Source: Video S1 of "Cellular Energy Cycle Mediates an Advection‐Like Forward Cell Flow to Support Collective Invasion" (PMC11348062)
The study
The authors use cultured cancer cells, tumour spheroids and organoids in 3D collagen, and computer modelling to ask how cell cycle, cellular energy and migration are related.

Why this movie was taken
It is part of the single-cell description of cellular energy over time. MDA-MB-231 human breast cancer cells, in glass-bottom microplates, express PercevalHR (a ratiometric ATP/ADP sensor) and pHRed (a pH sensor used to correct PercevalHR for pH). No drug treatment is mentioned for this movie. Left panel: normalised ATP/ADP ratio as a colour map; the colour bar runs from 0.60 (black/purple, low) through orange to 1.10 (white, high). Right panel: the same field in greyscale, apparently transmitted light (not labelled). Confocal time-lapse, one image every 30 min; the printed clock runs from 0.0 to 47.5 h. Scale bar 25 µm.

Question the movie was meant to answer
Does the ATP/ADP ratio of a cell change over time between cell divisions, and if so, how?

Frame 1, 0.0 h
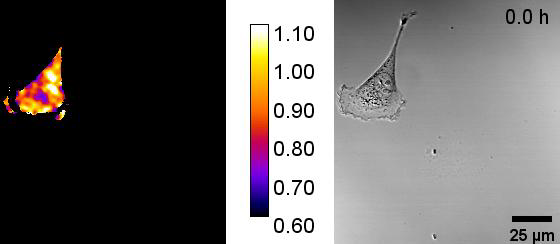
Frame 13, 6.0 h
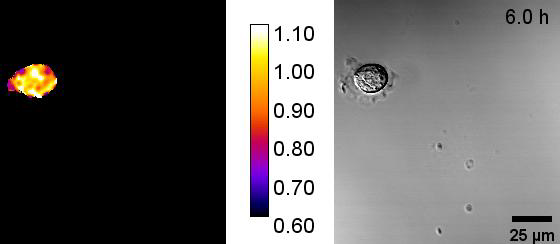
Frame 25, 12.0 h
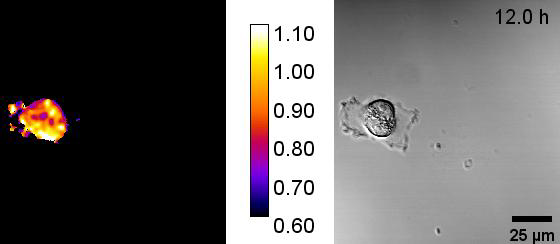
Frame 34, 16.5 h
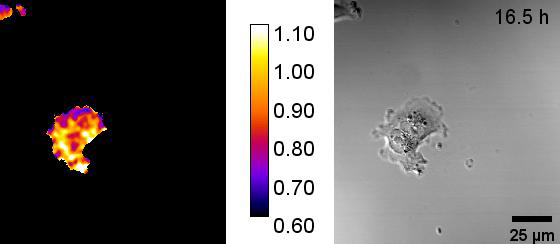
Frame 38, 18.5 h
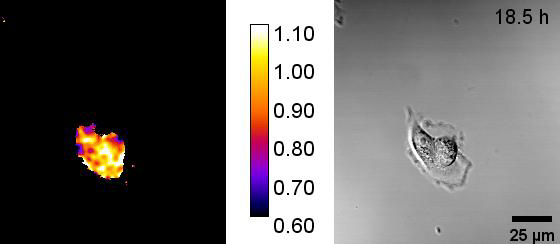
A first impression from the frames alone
The slow interphase climb was not present at the same phase in the mother: about 0.89 in her last hours before mitosis, about 0.97 in her daughters. Seen (averages in my notes): the mother, 1 to 6 h before rounding, averages about 0.89, as low as the newly divided daughters. The daughters climb to about 0.97 at 34 to 39 h. If the climb followed cell-cycle phase, the mother should already have been high. Inference: the step up at rounding and the fall after division recur, but the gradual climb may instead be sensor drift, bleaching, medium conditioning, a changed pH correction, or a real difference between generations. The shallower second fall (about 0.95 against 0.88) fits an upward drift too.

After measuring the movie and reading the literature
Mother cell lacked her daughters' high energy reading
In this one filmed family of cells, the energy-sensor reading was clearly lower in the mother's last hours before division than in her two daughters at the same stage, but the paper's 18-lineage average shows no such gap, so ordinary variation between cells is the likeliest cause and instrument drift is not excluded.

What could not be tested comes first: the cause of the gap. Raw sensor channels, non-dividing cells and the paper's individual traces are not available, and Fig S1a would not open.

What is seen: one breast cancer cell divides at 7.5 h and her two daughters at about 41.5-42 h. The mother reads 0.888 over 0-5 h and 0.994 when round. Her newborn daughters read 0.898, climb to 0.971 at 34-39 h, and reach 1.015 around rounding; granddaughters read 0.945. All 11 of 11 late-daughter frames exceed all 11 mother frames, and the gap of 0.083 persists at equal cell size. The decoded value at the first division is 1.00, as the normalisation demands. But this is one family.

In this family, then, the climb is not tied to phase: a mother within six hours of mitosis reads like a newborn. The first reader suspected drift. That is reasonable and not excluded. For it: transmitted background brightens from about 160 to 185 after 24.5 h, and the level shortly after the second division is 0.949 against 0.898 after the first. This second number goes against my own preferred reading. Against drift: the ratio turns up at about 15 h (10.5-18), before the background, and the two are uncorrelated once detrended. A straight clock trend misses mother and granddaughters, though a late, saturating drift would not. Two of four granddaughters are near 0.90 by 47 h, and one stranger at 47.5 h reads 0.84.

Fig 1e weighs against a general effect. Its 18 averaged lineages show similar levels before the first division (0.925-0.95) and before the second (0.925-0.955), with about 0.90 after both (by eye). Drift or a generation effect common to the experiments should have separated them; drift in this one field could hide in the average. The implied spread between cells, about 0.08 (inferred from SEM), makes this mother and these daughters unremarkable.

Fig 1e also looks mostly flat between a quarter and about nine tenths of the cycle, so the long climb in this movie is not its main feature. The S1a caption says 'continuously increases', and DNA-content staging (Fig 1c) does show higher G2/M values, so I do not extend this beyond Fig 1e.

Conclusion: observation confirmed in 1 of 1 family; interpretation partly supported. Lineage scatter is likeliest (45%), field drift a close rival (33%), shape a contributor. An inherited energy state is possible but unsupported. No other movie carries the sensor.

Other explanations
A. Clock-time drift in this field (laser balance, focus, medium, pH correction), about 33%. FOR: transmitted background, about 160 until 24.5 h, rises to about 185, so the imaging did change; the post-division level shifts up by 0.050; ratio on clock time plus area gives R2 0.87 within 9-39 h. AGAINST: the ratio turns upward earlier than the background (hinge 15 h, 95% 10.5-18, against 24.5 h, 23-25.5) and detrended values are uncorrelated (r=0.10), which speaks against this one imaging change, not against every drift; a straight clock trend fitted on the daughters predicts 0.80 for the mother and 1.03 for granddaughters, observed 0.888 and 0.945, but a drift that starts late and levels off would escape this; one of four granddaughters, seen separately at 45-46 h, reads 0.89-0.91 and the lower pair 0.905 at 47 h, while the upper pair reads 0.962; a stranger at 47.5 h reads 0.838; Fig 1e shows no upward shift, but it pools wells and cannot exclude drift in this one.
B. Cell shape or thickness as main cause, about 10%. FOR: rounded or compact cells read higher; detrended ratio and area per cell correlate at r=-0.62. AGAINST: size-matched gap stays near 0.07.
C. A real rise between generations or inherited energy state, about 8%. FOR: shared by 2 of 2 daughters; granddaughters stay partly high. AGAINST: 1 family; 2 of 4 granddaughters near newborn level; Fig 1e.
D. Mother at an earlier phase, about 4%: she rounds at 6 h, so she is within 1-6 h of mitosis.
E. Field position, minor: adding x does not improve the fit (AIC -547.7 against -549.0).

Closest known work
Nearest: PMC11348062 (source, opened): same cells and sensor; Fig 1d,e plot levels before and after one or two divisions. Same: peak at division and fall after it. Differs: no mother-daughter gap on average. Left as new: only that 1 displayed lineage departs from this average.
PMC7536222 (opened, passages): L1210 leukaemia cells; ATP falls in mitosis with an approximately stable ATP/ADP ratio; no generation comparison.
PMC6744572 (opened, passages): MDA-MB-231 with PercevalHR and pHRed; ratio rises with confinement; 12 h imaging; no cell-cycle or lineage data.
PMC13615503 (abstract only): ATP-Red, benchmarked against PercevalHR, for single-cell energy differences.
No paper on mother-daughter PercevalHR levels was found, but the searches cover titles and abstracts only.

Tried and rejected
Pixel-noise bias from bleaching (SD flat). Geometry alone (size-matched gap remains). Field position (no fit improvement). Transmitted background as a proxy for the driver: later onset and no detrended correlation; drift of other kinds is not rejected. Edge neighbours as a drift reference: too few, partial and unlike one another. Other movies: no ATP/ADP sensor. Fig S1a: could not be opened. Touching cells were not split, so most daughter values are sister averages. Fig 1 values were read by eye.

